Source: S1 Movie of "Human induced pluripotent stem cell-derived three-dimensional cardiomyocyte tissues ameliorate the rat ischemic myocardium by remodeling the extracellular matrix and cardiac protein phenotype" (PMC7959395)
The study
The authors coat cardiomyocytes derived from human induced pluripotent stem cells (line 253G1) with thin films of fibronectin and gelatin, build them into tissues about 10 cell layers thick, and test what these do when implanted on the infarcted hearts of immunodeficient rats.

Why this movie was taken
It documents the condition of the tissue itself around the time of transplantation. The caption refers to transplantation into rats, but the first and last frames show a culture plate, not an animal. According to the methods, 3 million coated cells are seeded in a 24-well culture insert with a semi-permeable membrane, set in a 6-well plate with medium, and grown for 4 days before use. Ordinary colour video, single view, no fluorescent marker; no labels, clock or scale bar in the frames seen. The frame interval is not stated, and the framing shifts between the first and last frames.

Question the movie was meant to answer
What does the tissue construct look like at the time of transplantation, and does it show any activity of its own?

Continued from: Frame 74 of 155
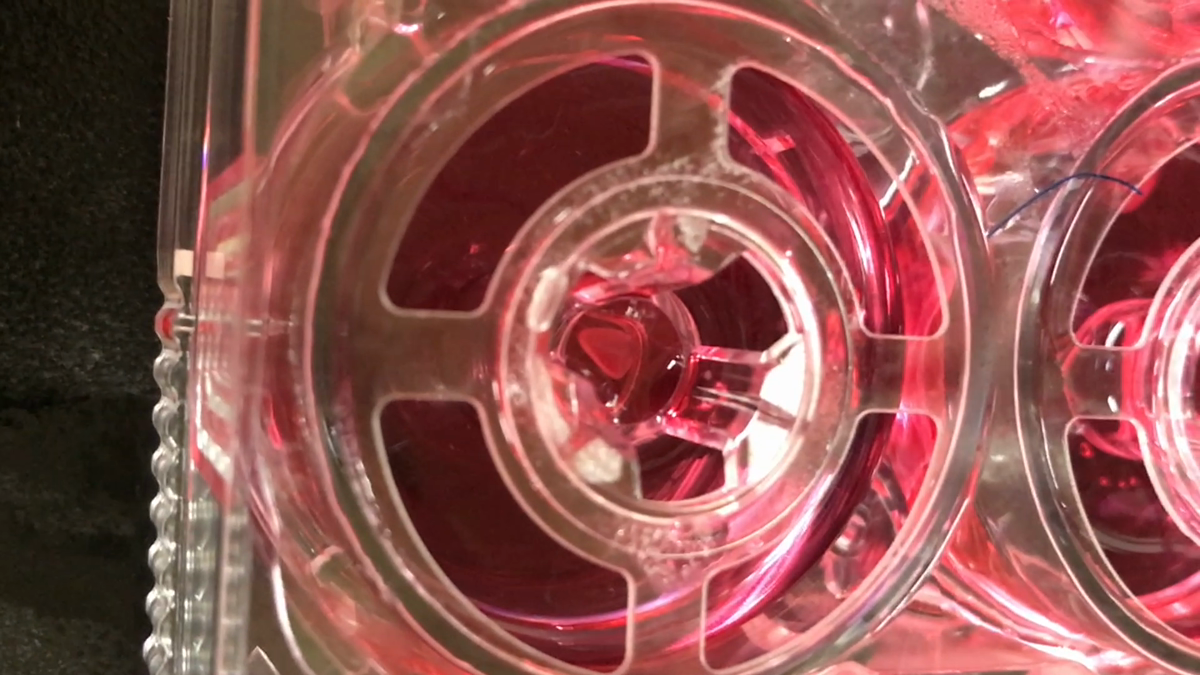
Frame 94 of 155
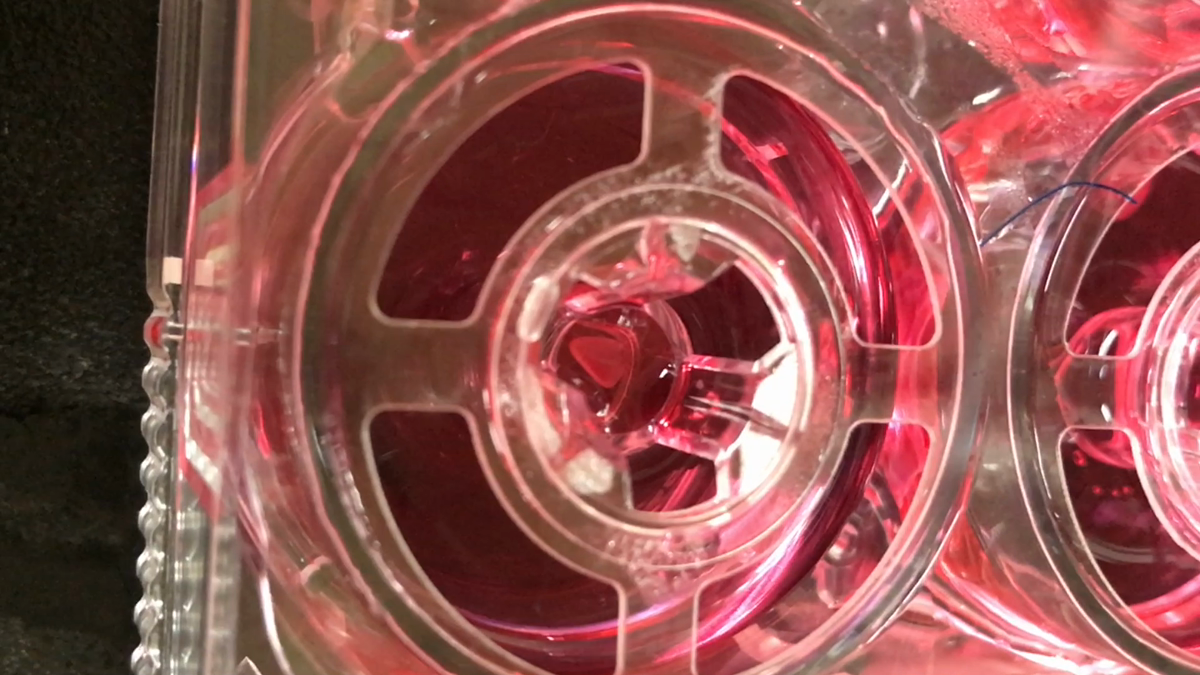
The construct still shows no second contraction and is most simply read as resting. From frame 74 to frame 94 the reflection over the tissue stays a broad triangle, and its long edge holds its place to within a few hundredths of the distance it moved in the first event. A twitch like the first would have been obvious, and even one a tenth as large should have shown.

About 90 frames have now passed since the first onset. If that event was a beat, the tissue's pacemaking is slow compared with the twitch itself: about 30 frames of shortening and recovery, then at least 60 of rest. A long quiet after one event still fits either slow firing or a single disturbance of the medium, and only a repeat of the same movement would separate them.

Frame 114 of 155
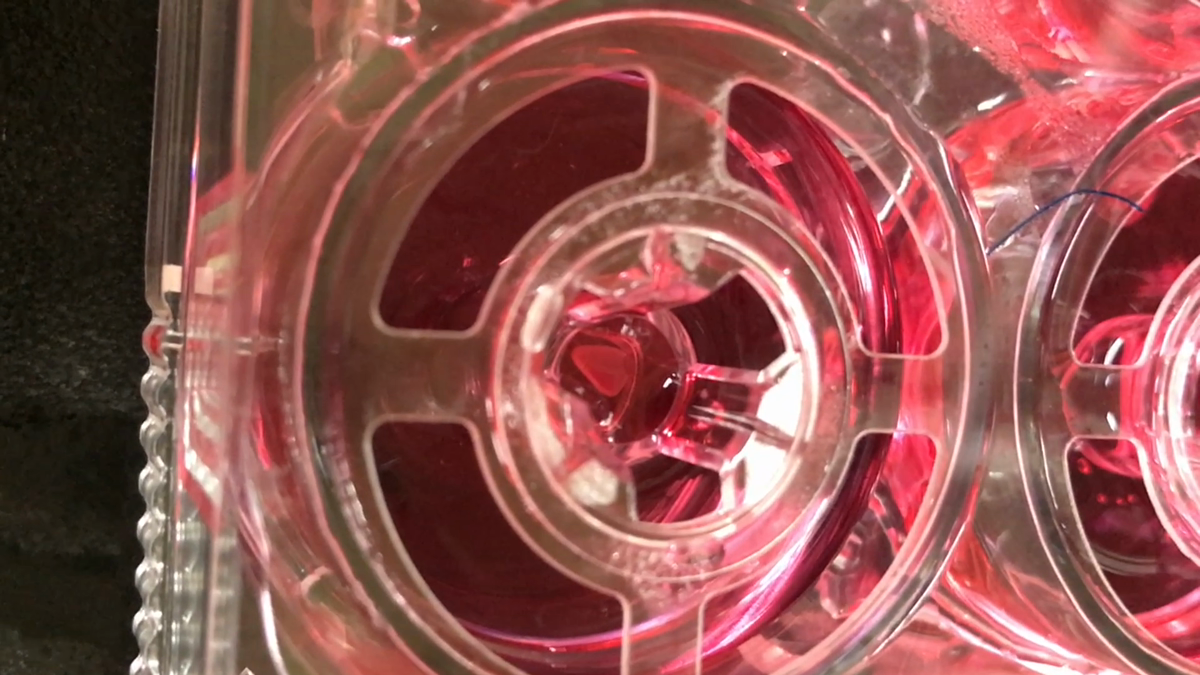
The construct again shows no contraction. From frame 94 to frame 114 the reflection over the tissue stays a broad triangle with its long edge steady, including around frames 101 to 104, where only the camera moves. Even a twitch a tenth the size of the first would probably have been caught.

About 110 frames have now passed since the first onset. If the first narrowing was a beat, the pacemaking cells fire slowly; beating of iPSC-derived cardiomyocytes slows as they cool (PMC10098744), so time outside the incubator could contribute if the plate was not kept warm. A single disturbance of the medium remains a serious alternative while the event has not repeated. This quiet does not show that the tissue is non-viable.

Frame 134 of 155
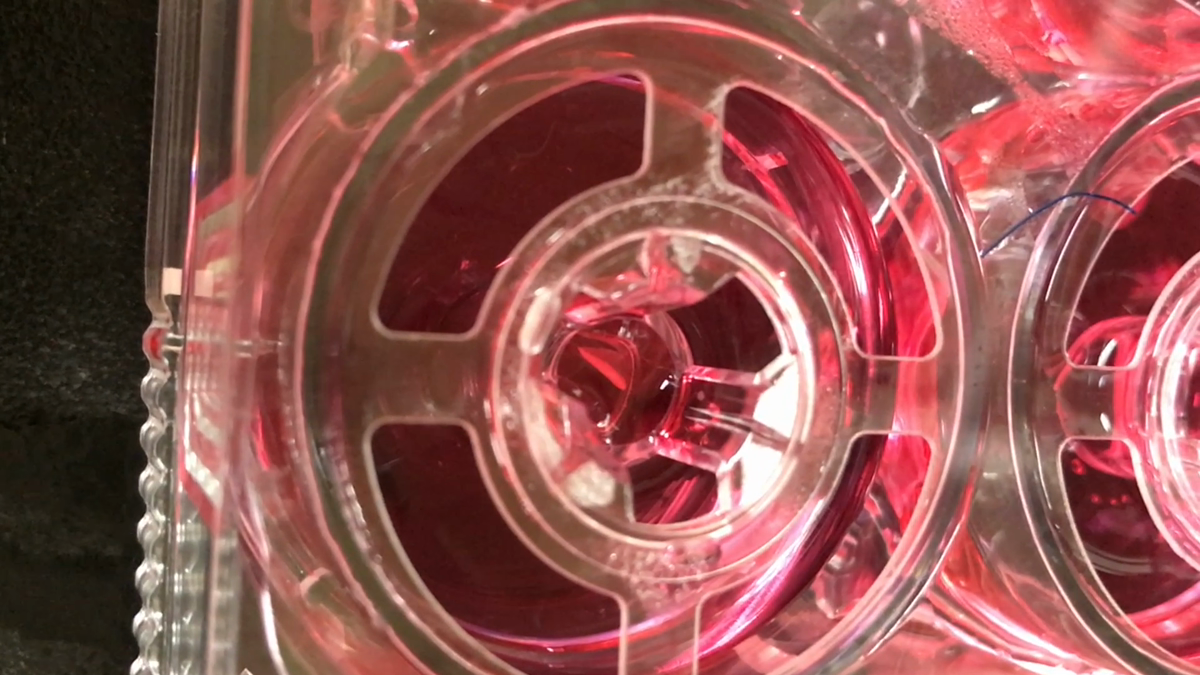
The construct probably contracts again here, repeating the first movement. The reflection over the tissue stays a broad triangle until about frame 120. From frame 121 its long edge sweeps toward the curved rim, is halfway by frame 124, reaches its limit by about frame 128 and is only starting to fall back by frame 134. The patch again loses nearly half its area and gains a bright leading band. The rim hardly moves relative to the insert, the light beyond it shifts as before, and the medium in the neighbouring well shows no matching change, so camera drift or sloshing of the whole plate explains this poorly.

The onset comes about 119 frames after the first, with no beat of similar size between. The two shortenings match in direction, size and speed, which favours muscle: pacemaking cells probably fired and coupled neighbours shortened together, holding tension while calcium stayed high. One interval cannot show whether the rhythm is regular. A gradual reopening would complete the match; a repeated local disturbance of the medium remains possible.

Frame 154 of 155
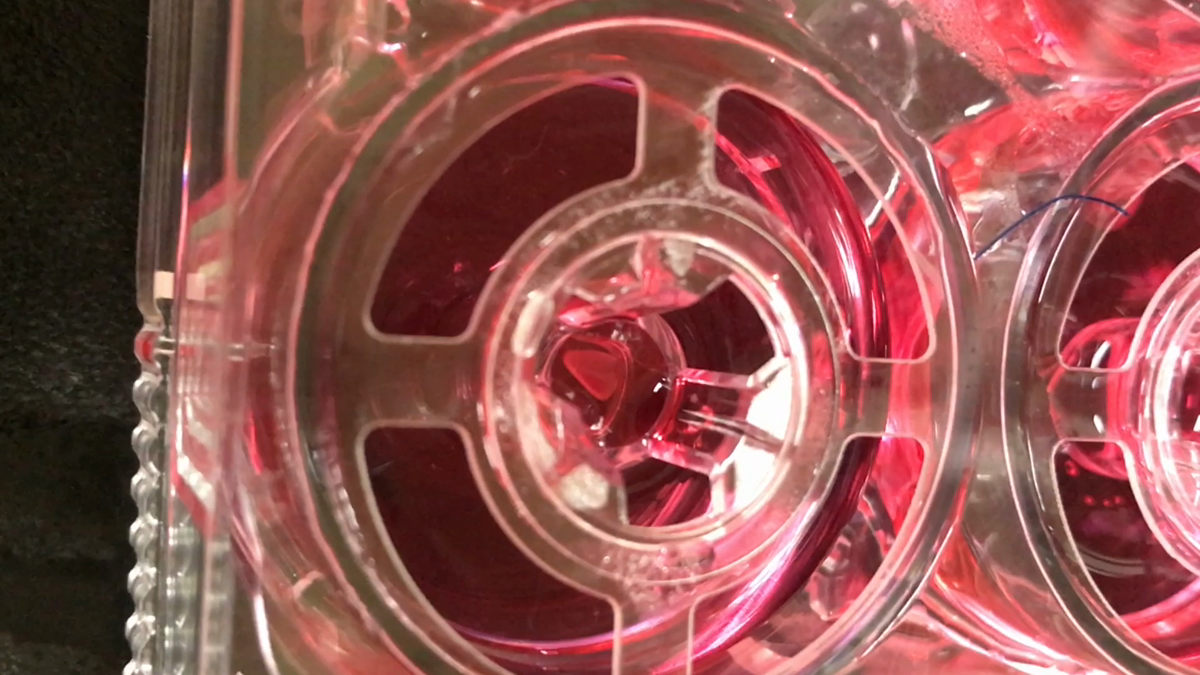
The construct is relaxing from its second contraction, giving the movie a second near-complete cycle. The reflection over the tissue fills out gradually after frame 134, as its long edge moves back from the curved rim, and is a broad, rounded triangle by frame 154, with about nine-tenths of the movement recovered. The rim and the medium in the neighbouring well keep their form apart from camera drift.

The two cycles nearly superimpose when shifted by 119 frames: a fast shortening, a brief hold, then a slower return without overshoot. A disturbed liquid surface would more likely vary in size and swing past rest, so this stereotyped shape favours coupled cardiomyocytes clearing calcium and releasing cross-bridges, though a repeated local disturbance is not excluded.

The tissue therefore probably beats spontaneously, without visible stimulation, around the time of grafting, which would mean that enough of its cells are alive, excitable and probably coupled to move the surface. With one interval between beats, regularity is unresolved, and the reflection cannot measure force, synchrony or the fraction of viable cells.

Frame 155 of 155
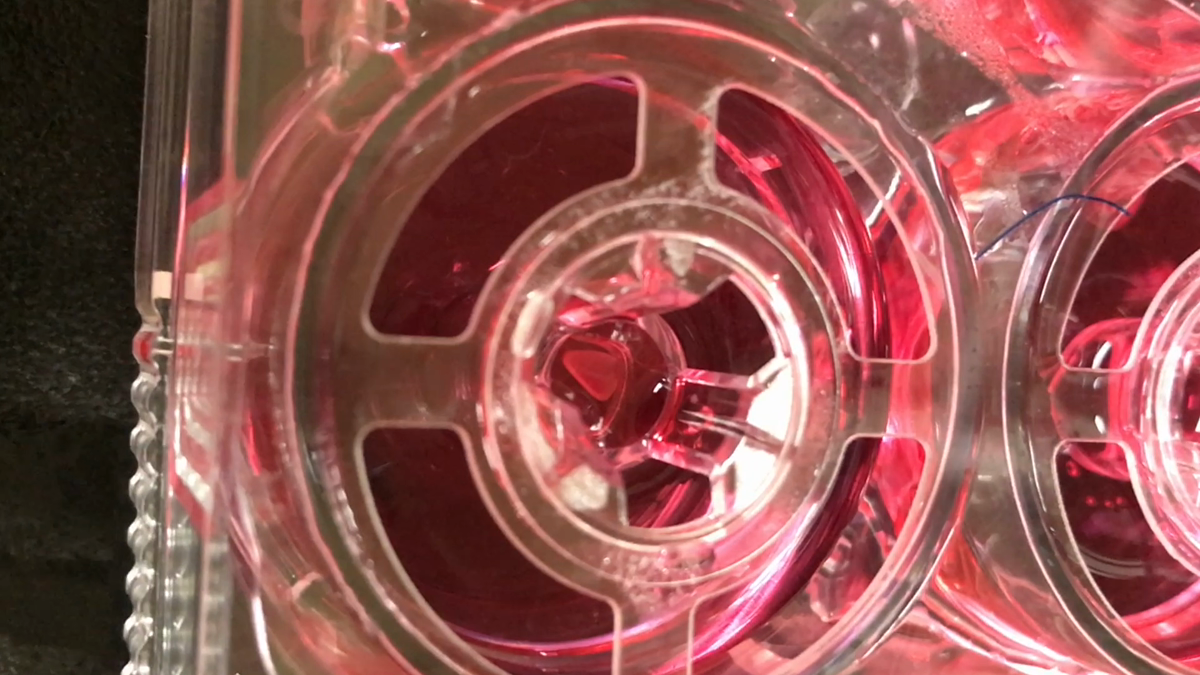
The construct did not visibly change in this last frame. The reflection over the tissue keeps the broad, rounded triangle it had at frame 154, and the plate and insert differ only by a slight camera shift. The movie therefore ends with the tissue most simply read as relaxed or nearly so, with cytosolic calcium low and few cross-bridges attached. One frame cannot show whether the last of the relaxation is finished or when the next beat would come.

The case for spontaneous beating rests on two nearly identical cycles about 119 frames apart, with quiet between them. Regularity and synchrony remain unresolved, the rate cannot be given in beats per minute without a frame interval, and nothing here shows how the tissue behaves after grafting.

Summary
The construct is a slab of coated human iPSC-derived cardiomyocytes, cultured unpaced in an insert. In such cells generally, pacemaking cells fire, gap junctions spread the action potential, and calcium drives sarcomere shortening. Here the tissue's outline is not resolved. Its probable movement is read from a reflection over the tissue.

The tissue probably contracted twice. In the first event the long edge of the reflection began to sweep toward the curved rim near frame 2, reached its limit by frames 8–9, held to about frame 15 and was back by about frames 30–35. The second began at frame 121, peaked near frame 128, began to return around frame 134 and was about nine-tenths recovered by frames 154–155. Each cost the patch nearly half its area, and the two time courses nearly superimpose at a shift of 119 frames. No contraction of similar size occurred between them; small changes around frames 45–65 came with a fast camera swing. The insert rim hardly moved in either event, so camera drift does not explain them. The frame interval is unknown, so none of this converts to seconds.

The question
The movie answers partly. The construct sits in its culture insert under medium, but its edge, thickness and surface are not resolved, so its appearance is poorly documented. It probably contracts spontaneously, with no stimulation visible: two stereotyped cycles, each a fast shortening and a slower return without overshoot, separated by a long rest. A repeated local disturbance of the medium inside the insert is not excluded, because the evidence is a reflection, but it would have to recur with the same size and shape. Regularity, synchrony, force and viable fraction cannot be judged, and no animal or graft appears in the frames seen.

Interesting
1. *Slow relaxation.* Shortening took about 6–8 frames and reopening about 15–25. If these are beats, calcium clearance may be slow, as in immature cardiomyocytes. Confidence is moderate for the asymmetry and low for its cause, since reflection position is not proportional to shortening. Calcium imaging with simultaneous force recording, with and without SERCA inhibition, would test it.

2. *Long rest between beats.* The cycle of about 119 frames is mostly rest. If the video runs near 30 frames per second, which is a guess, that is about one beat every 4 seconds, slower than the 40–70 beats per minute reported for human engineered heart tissue made from embryonic stem cells (PMC3197640). Cooling could contribute, since iPSC-derived cardiomyocytes beat more slowly at lower temperature (PMC10098744). Confidence is low, with only one interval. Longer, time-stamped recordings at controlled temperature would test it.

3. *Tissue-scale movement.* A change visible in ordinary video, reaching across the insert floor, suggests many cells pulling together, so coupling may extend across the slab. Synchronous beating has been reported for related tissues built from iPSC-derived cardiomyocytes (work cited in PMC7098983). Confidence is moderate that the tissue moved and low on coupling. A cell-free insert and blebbistatin would test the source. Optical mapping with a gap-junction blocker would test coupling.

